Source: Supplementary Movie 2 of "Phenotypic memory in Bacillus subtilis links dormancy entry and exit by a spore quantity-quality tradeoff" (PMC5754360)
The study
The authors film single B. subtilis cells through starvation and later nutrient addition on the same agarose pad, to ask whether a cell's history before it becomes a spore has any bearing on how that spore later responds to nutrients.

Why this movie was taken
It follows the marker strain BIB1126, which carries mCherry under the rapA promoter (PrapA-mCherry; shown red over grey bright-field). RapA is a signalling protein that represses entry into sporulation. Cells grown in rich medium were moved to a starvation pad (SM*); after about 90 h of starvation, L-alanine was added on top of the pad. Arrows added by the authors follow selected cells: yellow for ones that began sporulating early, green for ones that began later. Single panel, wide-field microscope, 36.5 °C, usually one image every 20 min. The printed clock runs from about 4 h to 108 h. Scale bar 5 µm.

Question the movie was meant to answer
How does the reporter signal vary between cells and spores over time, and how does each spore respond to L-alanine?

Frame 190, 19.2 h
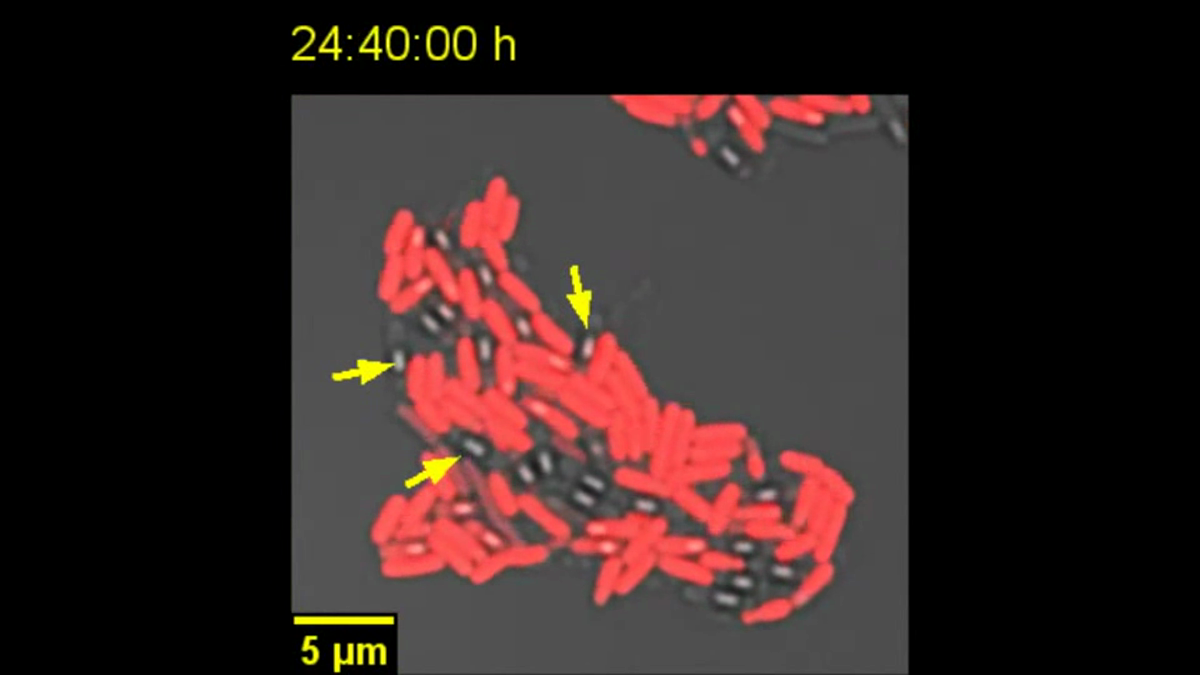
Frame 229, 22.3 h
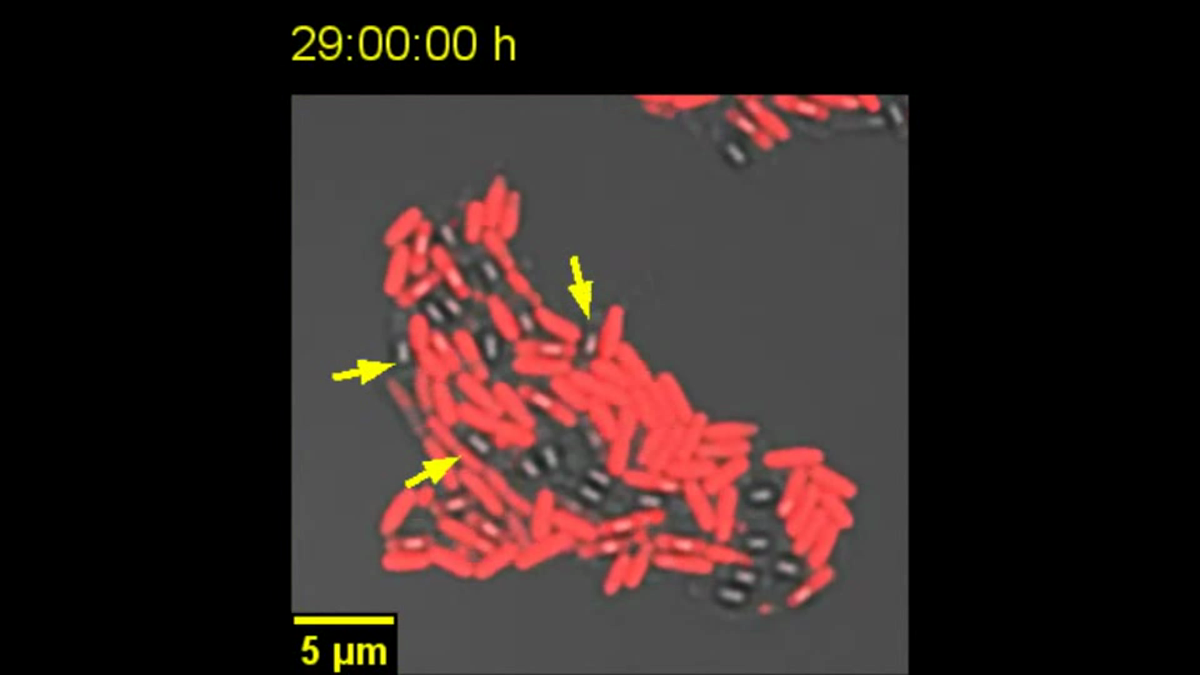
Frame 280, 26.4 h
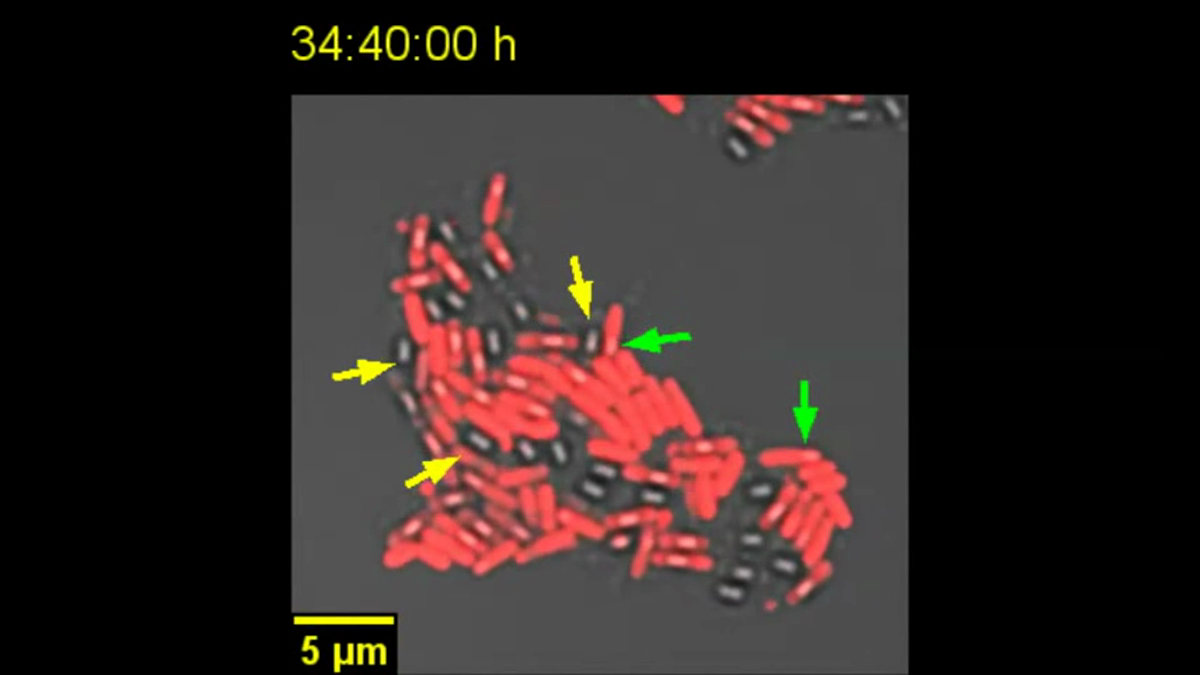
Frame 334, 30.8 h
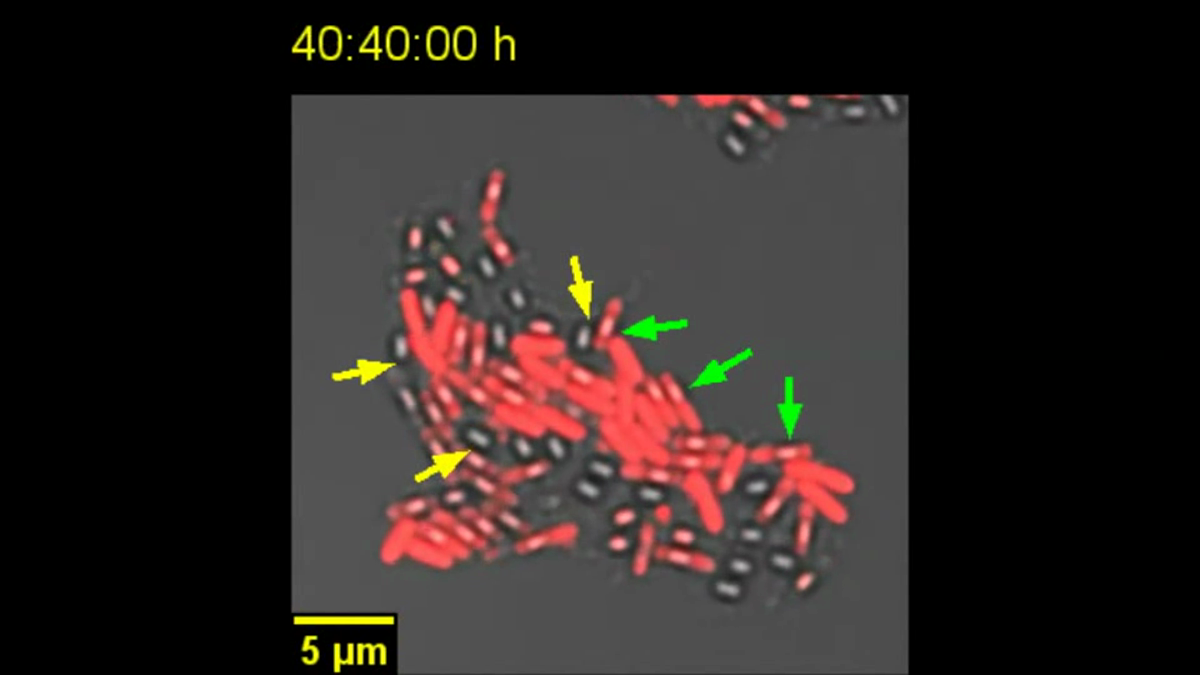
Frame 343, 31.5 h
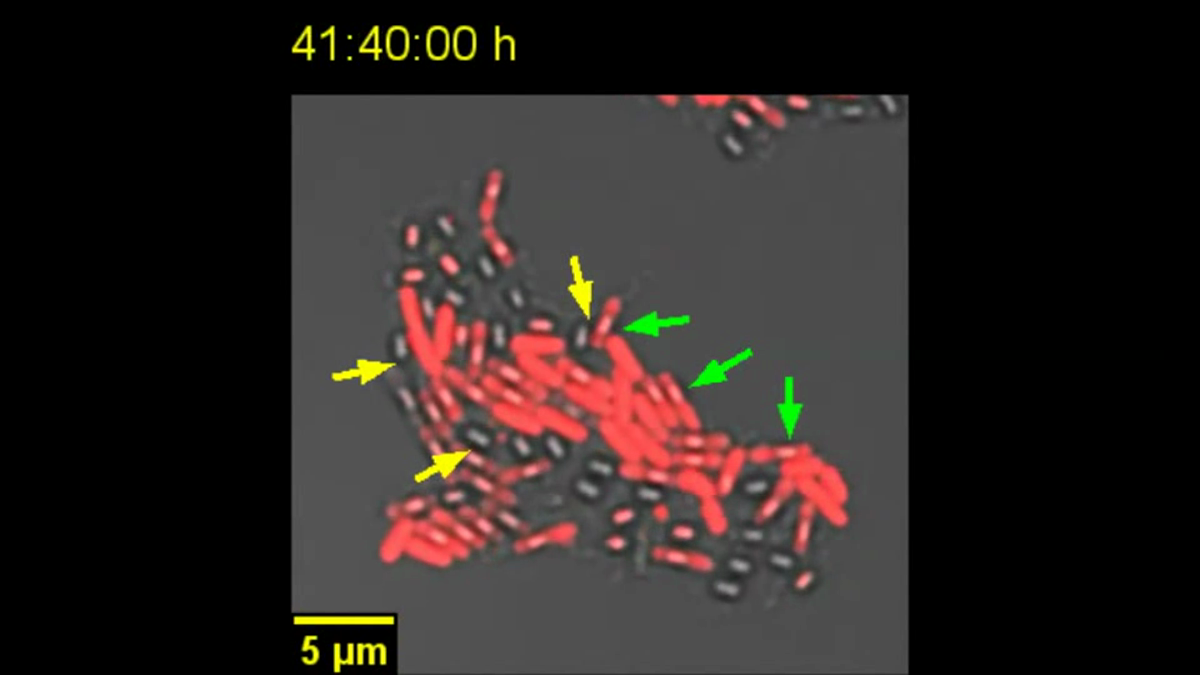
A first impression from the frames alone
A third class, late but weak in reporter, could separate reporter level from sporulation time. Seen: thin dim cells persist at about 24:40, gain modest mCherry from about 26 h, shorten into rods and show forespores in dim mother cells around 30 to 42 h. Pale-tinted spores remain in this area. After L-alanine some pale spores there are grey by 93:00 and others still refractile at 93:20, but no rods are seen to emerge from clearly tinted ones. Inference: if these are late, low-reporter spores that germinate promptly but do not grow out, germination speed would track reporter-linked state and outgrowth would track formation time or mother-cell nutrition. The early/low versus late/high comparison alone cannot make this split.

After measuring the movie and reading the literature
Six late, faint spores germinate but don't grow
In one colony, six of 70 spores formed late yet carried little of the marker; all six turned grey after alanine and none grew, but they are too few, and too clustered in one corner, to show what sets how fast they wake.

What could not be tested comes first: no second colony was measured (a check returned nothing), no position-matched sample was large enough, and Ald is not visible here. Cause is therefore untested.

A starving colony sorts itself: cells with little rapA reporter sporulate first, and those that switch it on wait. The first reader asked whether some wait with the reporter still weak. In this colony, 6 of 70 spores did.

I tracked spores back to their first bright forespore and read the reporter as red minus green. Nineteen formed before 20 h (median signal 3) and 51 later (median 65). Below the lower yellow-arrowed spore, thin, dim cells appear by about 22 h, elongate, redden from 26 h and make forespores at 30-36 h in pale mothers. Six spores trace to them, with signal 13-48. Three other tinted spores in that corner formed at 21-22 h in bright mothers.

After alanine, all six lose refractility between 93:00 and 94:20, and 0 of 6 becomes a rod by 108 h. Another late weak spore, #50, never germinated in the frames scored. In the colony 7 of 19 early spores grew out against 0 of 51 late ones (p=4e-5), although 0/6 against 7/19 alone is not significant (p=0.14). Among early spores, those that grew out formed earlier (13.7 versus 15.5 h, p=0.002), a post hoc result. One, #15, germinated only at about 95:00 yet grew out.

That the reporter sets germination speed is not established. By 93:40, 5 of 6 had germinated against 6 of 18 bright spores of similar age (p=0.06), but 93:00 and 93:20 are null, and within the six the two weakest germinated last. Within late spores the reporter does not predict germination time (rho 0.18, p=0.21). Position does (rho 0.37, p=0.008), and allowing for it leaves 0.10.

The paper holds much of this. Fig. 5b is this colony, and Fig. 5d plots about 20 late, weak spores among 810, unremarked in the text I read. It also separates germination from outgrowth for late spores and ald mutants. I did not find the late, weak spores' response given separately, but I did not read the whole paper or its Supplementary Information.

My reading, about 60% likely, is that these are the low-reporter tail of ordinary late spores, whose progenitors diluted an outgrowth factor. Scoring the late, weak spores of Fig. 5d, matched for position, would settle it.

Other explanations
1. Reporter-linked state sets germination speed, formation time sets outgrowth (first reader), about 0.1. FOR: germinated by 93:40, 5/6 thin-cell spores versus 6/18 bright late spores formed at 29-38 h (p=0.06); over all 70 spores, partial rank correlation of germination time with reporter given formation time 0.26 (p=0.03), with formation time given reporter 0.07 (p=0.54). AGAINST: no difference at 93:00 (2/6 versus 5/18, p=1.0) or 93:20 (4/6 versus 5/18, p=0.15); all late weak versus late bright 6/9 versus 16/42 at 93:20 (p=0.15), 7/9 versus 17/42 at 93:40 (p=0.07); no reporter effect within late spores (rho 0.18, p=0.21; partial 0.16, p=0.25) or within early ones (rho 0.25, p=0.29). Within the six, the two weakest (#27, #57) germinated last, the opposite of the prediction. Late weak #50 never germinated in scored frames. (A check.)
2. Position, such as alanine reaching the left side sooner, about 0.3 as cause of any faster germination. FOR: among late spores those further left germinate earlier (rho 0.37, p=0.008); with x held fixed the reporter effect is 0.10 (p=0.47). AGAINST: bright neighbours germinated 3/8 by 93:40 versus 5/6, too few to decide.
3. Chance or a post hoc group of six: not excluded.
4. First-wave spores: rejected by tracking. #40 is hidden by an arrow in a third of frames.
5. Overlay clipping or tint from neighbours: rejected as the cause of paleness (spores stay pale after mothers lyse), but it limits intensity regressions.
6. Ill or partly lysed progenitors, about 0.1: the cells look thin and a brighter cell there seems to dim at 20-22 h; lineage unresolved.

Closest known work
PMC5754360 (source, opened) is the nearest: same strain, same colony, late/low dots plotted, germination and outgrowth separated for early versus late. What is left as new is only the separate response of the late/low spores, here 6 of 70. PMC7407067 (opened at search hits only): MalS-GFP heterogeneity in spores and sporulation conditions; no early/late comparison by reporter in the passages seen. PMC3607599 (not opened): heterogeneous single-spore germination and outgrowth, per abstract. PMC13186041 (not opened): 'memory' of germinant pulses, a different thing. Only two searches were made.

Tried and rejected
First-wave origin of the six spores (rejected). Clipping or bleed-through as the source of paleness (rejected). Reporter as predictor of germination time within late spores (nothing, rho 0.18) or within early ones (nothing, rho 0.25); formation time within late spores (nothing, rho 0.07); the same measure does detect early versus late, 14/19 versus 14/51 by 93:00, p=0.0008. Held and black frames between 802 and 1156 were not counted as time. Movie 5 tracking gave no output. Many tests were run without correction.

